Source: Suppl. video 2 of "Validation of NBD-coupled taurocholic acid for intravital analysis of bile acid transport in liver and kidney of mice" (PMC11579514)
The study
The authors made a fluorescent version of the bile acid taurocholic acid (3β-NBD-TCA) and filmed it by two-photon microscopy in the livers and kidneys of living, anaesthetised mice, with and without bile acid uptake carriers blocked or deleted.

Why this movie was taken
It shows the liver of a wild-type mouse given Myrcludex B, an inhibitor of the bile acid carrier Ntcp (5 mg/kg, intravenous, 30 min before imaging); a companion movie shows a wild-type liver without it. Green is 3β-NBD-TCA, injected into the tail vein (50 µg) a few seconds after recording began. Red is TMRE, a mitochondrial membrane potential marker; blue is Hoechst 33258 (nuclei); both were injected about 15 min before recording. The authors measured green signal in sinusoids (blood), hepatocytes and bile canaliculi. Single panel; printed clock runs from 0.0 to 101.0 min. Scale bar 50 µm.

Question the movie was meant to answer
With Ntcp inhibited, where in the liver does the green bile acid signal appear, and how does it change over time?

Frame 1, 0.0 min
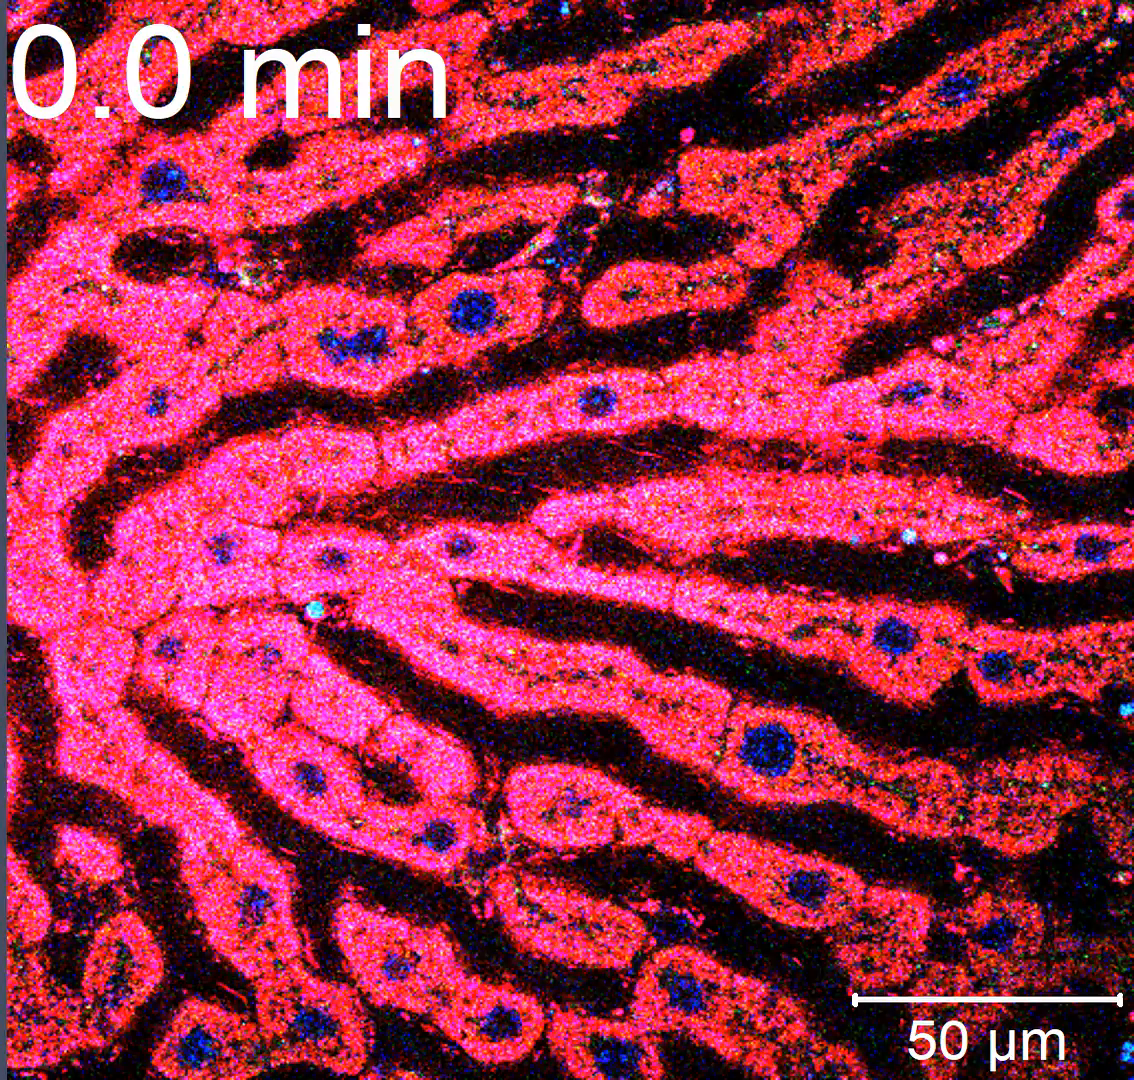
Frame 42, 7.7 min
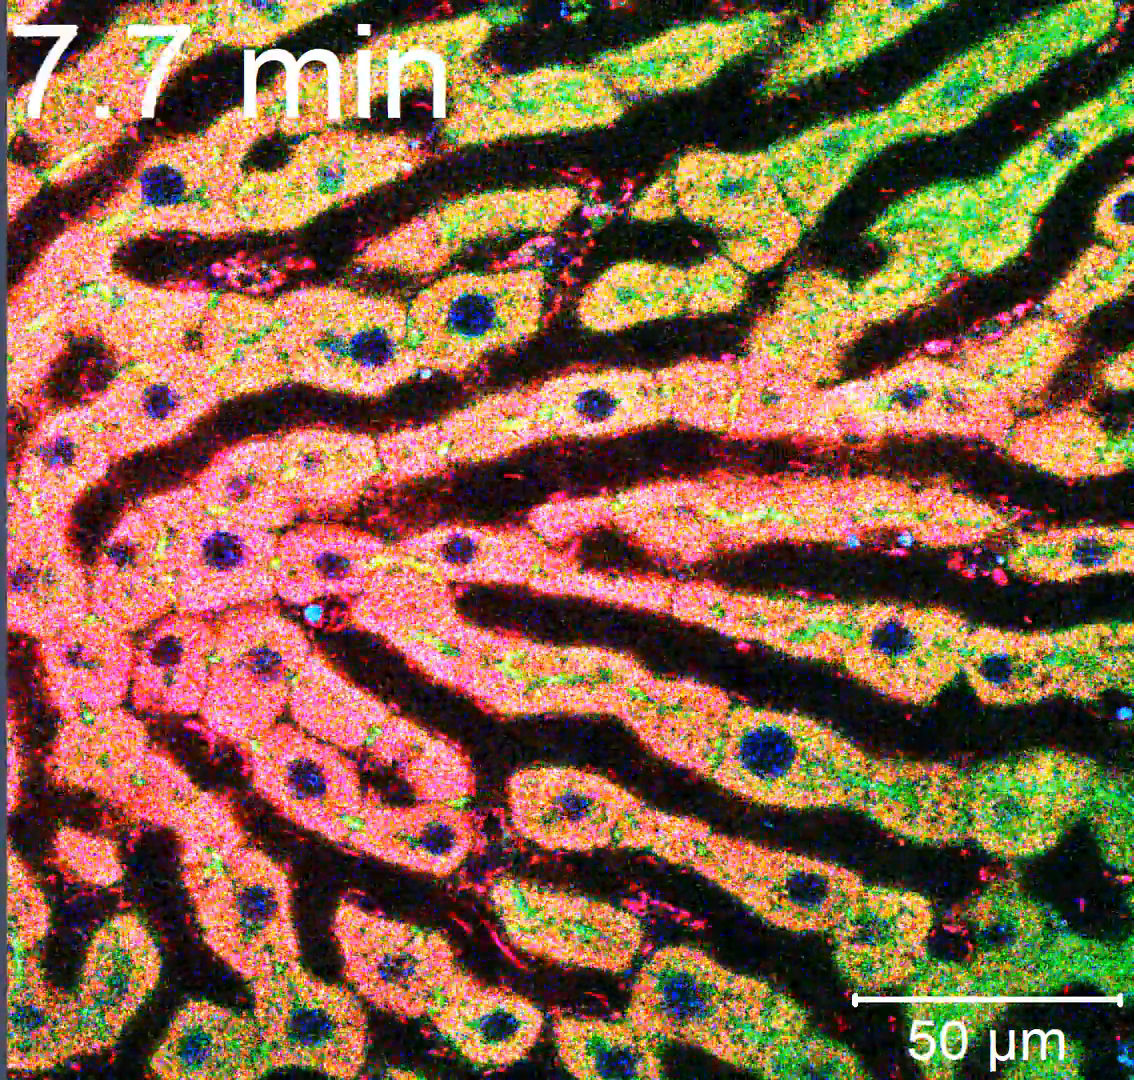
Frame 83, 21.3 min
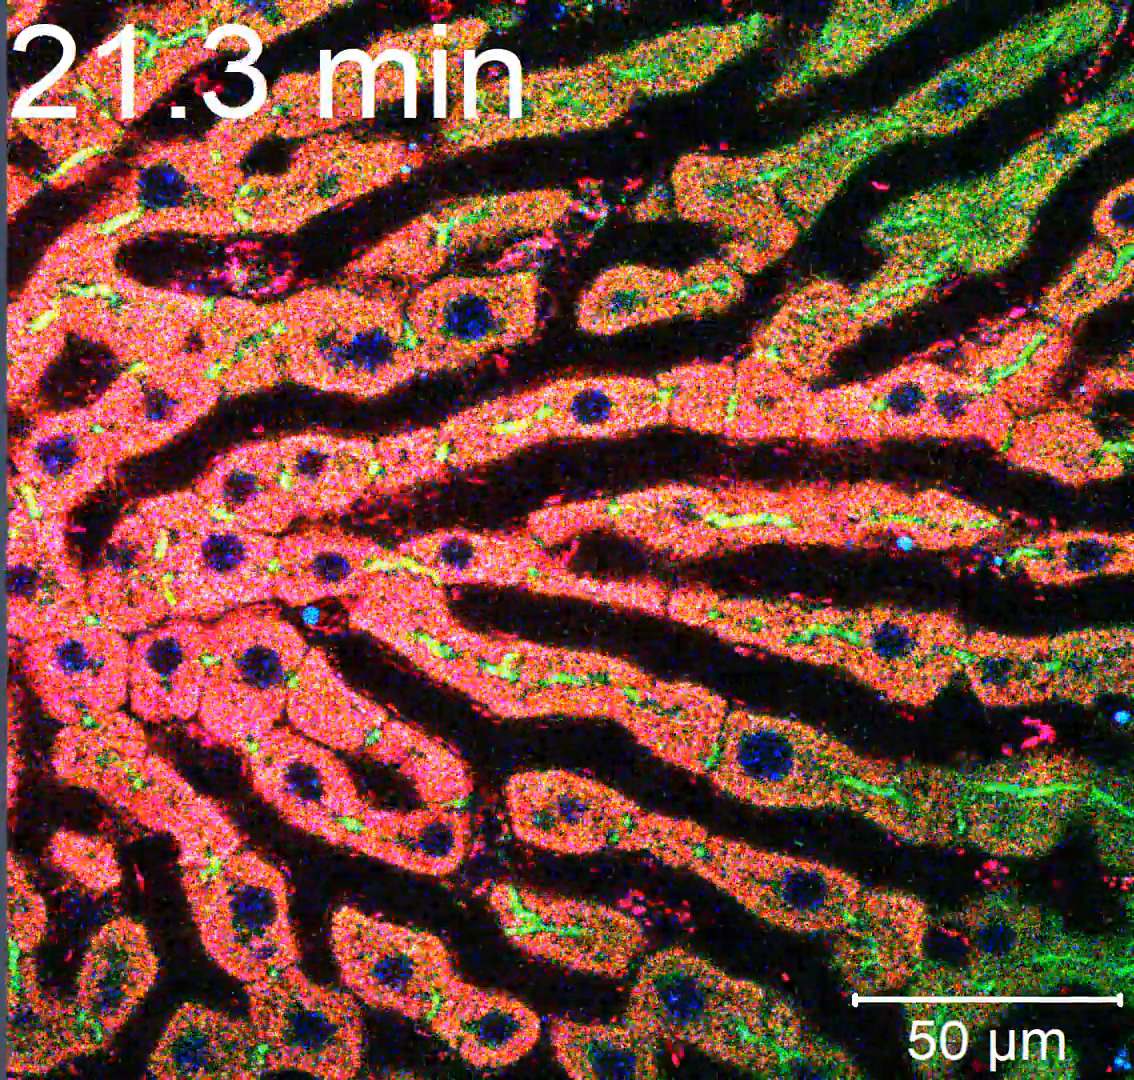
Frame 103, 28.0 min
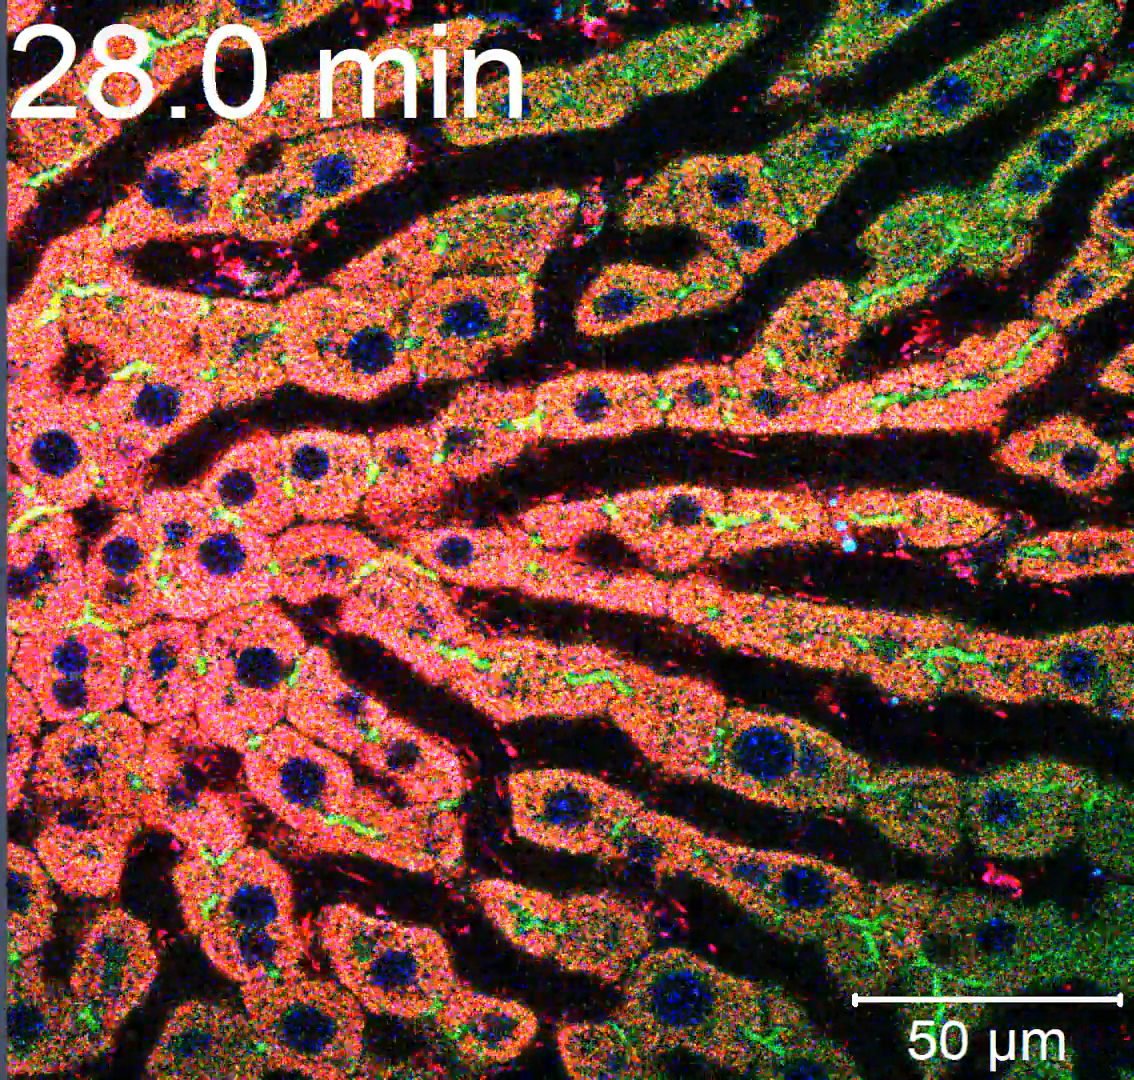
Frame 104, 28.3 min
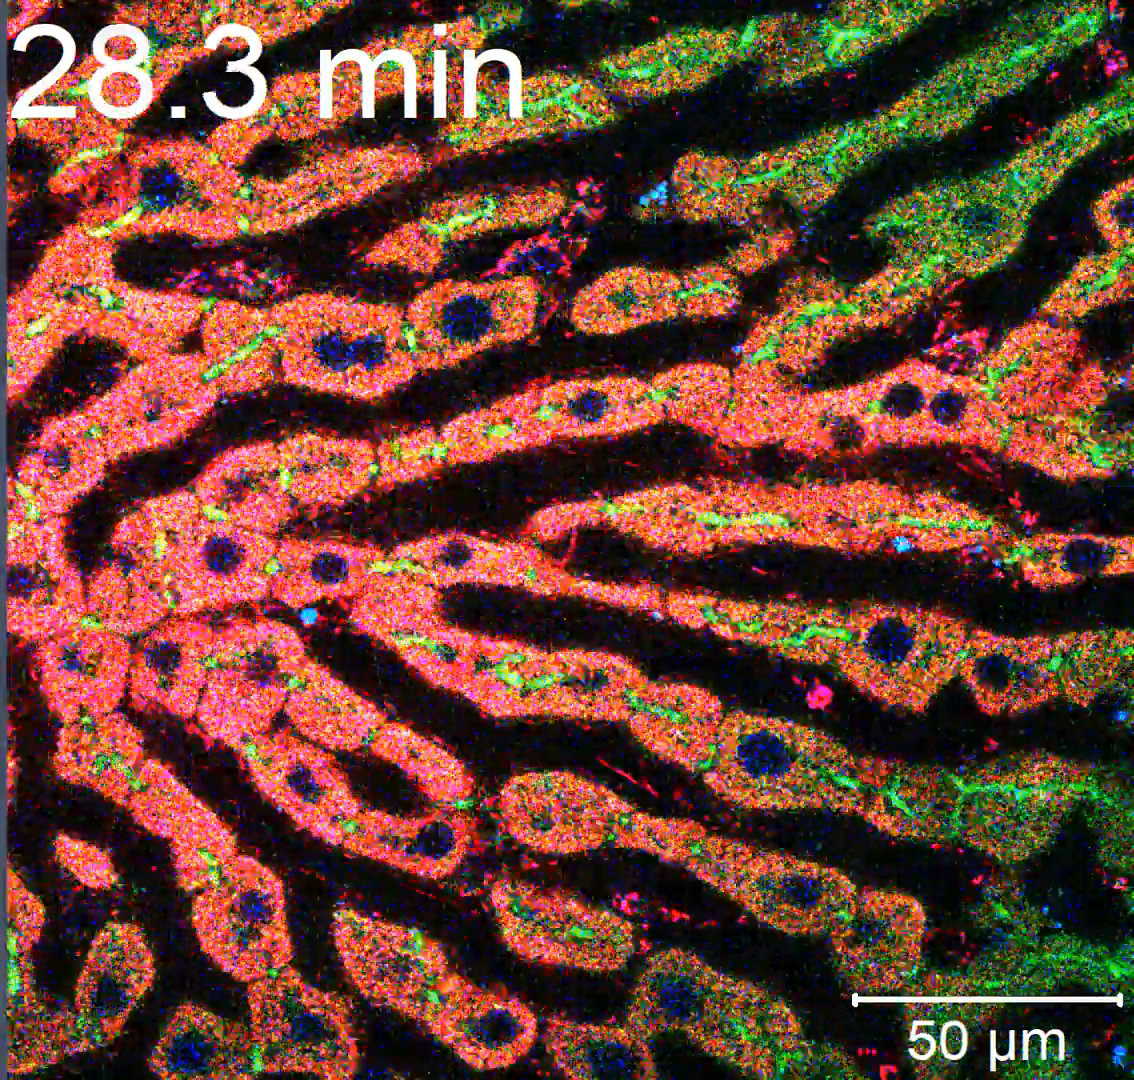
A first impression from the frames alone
The hepatocytes that meet the blood bolus last load the most bile acid while Ntcp is targeted. Seen: tracer enters sinusoids first at the plate convergence, yet by 3–8 min downstream hepatocytes hold the most 3β-NBD-TCA and then lose the most, levelling with the inflow cells by about 21–28 min. Established: for a high-affinity uptake system, the first cells along the blood path usually take the largest share, and some Oatp carriers are reported to be richer toward the central vein. Inference: targeting Ntcp may shift bile acid uptake downstream to an Oatp-rich zone, or export may be slower there. The zonal reversal would say more than the persistence of total uptake.

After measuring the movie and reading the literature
Ntcp-inhibited liver loads bile acid farther downstream
In the one filmed mouse liver with its bile acid carrier Ntcp inhibited, cells that blood reached last gained about 1.4 times more fluorescent bile acid than cells it reached first and emptied more slowly; uncorrected signal in one untreated and two Oatp-deficient livers did not show this, but whether the inhibitor causes it is untested.

First, what is missing. Each condition is one film of one mouse, no carrier was stained, and no film lacks TMRE. One needed test came out against the claim: divided by local blood signal, untreated liver is about as downstream-high at 3 minutes as the Ntcp-inhibited one (1.47 against 1.54). A drug-specific shift in early uptake is therefore not shown.

What is seen is clear. Blood enters a lobule at its edge and drains at its centre, so the first hepatocytes it meets might be expected to take most of a bile acid pulse. In this wild-type mouse given Myrcludex B, the pulse reaches the convergence of the plates first, the TMRE-bright end that the same laboratory uses to mark the periportal zone. Yet by 3 minutes the farthest quarter of 221 hepatocyte tiles had gained 1.41 times as much green as the nearest, rising to 1.94 at 14 minutes. All 6 of 6 sectors agree; arrival time gives the same answer; dropping the brightest patch leaves it. Far cells emptied more slowly, half-time 12.8 against 9.0 minutes. Levelling by 21-28 minutes is true only of raw green; corrected parity comes near 77 minutes.

In raw signal none of the 3 other liver films shows it: untreated 0.95, Oatp-deficient 0.80, both routes blocked little loading. That order fits an upstream-weighted Ntcp and downstream-weighted Oatps, but this is inference. The later divergence survives normalisation: 2.12 here against 1.38 untreated at 14 minutes, with downstream half-times of 12.8 and 8.7 minutes.

Other measurements count against it. The Oatp-deficient tilt fades, has one of 6 sectors reversed and barely follows arrival time; that liver also keeps a larger fraction downstream. The doubly blocked liver's weak gradient changes sign with the correction used. TMRE proxy predicts load better than distance at 3 minutes (-0.42 against 0.32), so dye interference is not excluded, although distance matters in every TMRE band and the gradient grows as TMRE fades. Clipping and dim optics do not explain it.

The source paper reports no visible effect of Myrcludex B in wild-type liver and plots whole-compartment means (Figures 5 and 6). The nearest precedent is slower pericentral clearance of aflatoxin B1. What is left as new is a downstream bile acid load in one Ntcp-inhibited liver; the study's other mice could test it.

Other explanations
(1) Difference between animals or fields (perfusion, depth, zonal export) unrelated to Myrcludex B: about 30%. For: n=1 per condition; normalised WT is similar at 3 min. Against: 6 of 6 sectors agree; the raw ratios of WT + Myrcludex B, WT and OatpKO fall in the predicted order.
(2) TMRE interference (quenching, bleed-through, display): about 15%. For: TMRE is strongest at this inflow (blue 129 vs 85 in WT), and its proxy predicts load better than distance at frame 28 (-0.42 vs 0.32). Against: distance remains with proxy fixed and in every TMRE band (rho 0.21-0.59); in OatpKO and WT load rises with TMRE at fixed distance for the green proxy (0.48, 0.22); the gradient grows while TMRE fades, opposite to unquenching. Red is near clipping, so not excluded.
(3) Slower export or re-uptake downstream as the main cause: about 10%. For: longer far half-time. Against: the difference is present at 1-2 min, during loading.
(4) Depth or illumination: about 4%. Sinusoid tracer is slightly dimmer downstream, which would hide the gradient. Nuclear check failed for numbers (12 nuclei).
(5) Flow read backwards: about 1%; arrival and TMRE zonation agree.

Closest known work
Nearest: PMC8166722 (opened passages). Same group, TMRE zoning, aflatoxin B1 along the lobule: cytoplasmic half-life 9 min periportal vs 63 min pericentral, no zonal difference in peak. Same: slower downstream clearance, same method. Differs: P450 substrate, no carrier inhibition. Left as new: a downstream-high peak and slower downstream loss of a bile acid tracer in one Ntcp-inhibited liver.
PMC11579514 (source, opened): same movies, no zonal liver analysis.
PMC5316407 (opened passages): TMRE marks periportal cells; CLF bile acid analogue imaged; no zonal bile acid result in the passages returned.
PMC4657468 (opened passages): Ntcp knockout and Myrcludex B, sodium-dependent taurocholate uptake lost, sodium-independent kept; no zonation in the passages searched.
PMC10871794 (opened passages): zonal NTCP, OATP1B1, OATP1B3, BSEP in human biopsies; no live uptake.
PMC11628858 (opened passages): hepatocyte hopping with downstream Oatp re-uptake of a drug glucuronide, no zonal imaging.
Ten searches found no report of zonal bile acid uptake changing on Ntcp inhibition. Classical perfused-rat acinar taurocholate work is remembered, unchecked and largely outside this library.

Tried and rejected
Rejected: clipped green; backward flow; single bright patch; dim downstream optics, wrong direction; fading TMRE baseline, rescaled and unchanged. Discarded: Hoechst nuclei as illumination reference, too few. Unresolved: sinusoid normalisation (the WT plateau falls 68 to 44 from optics or from real extraction) and TMRE interference. Not run: a direct bootstrap of this movie against WT after normalisation, and per-cell segmentation; the call budget was spent.

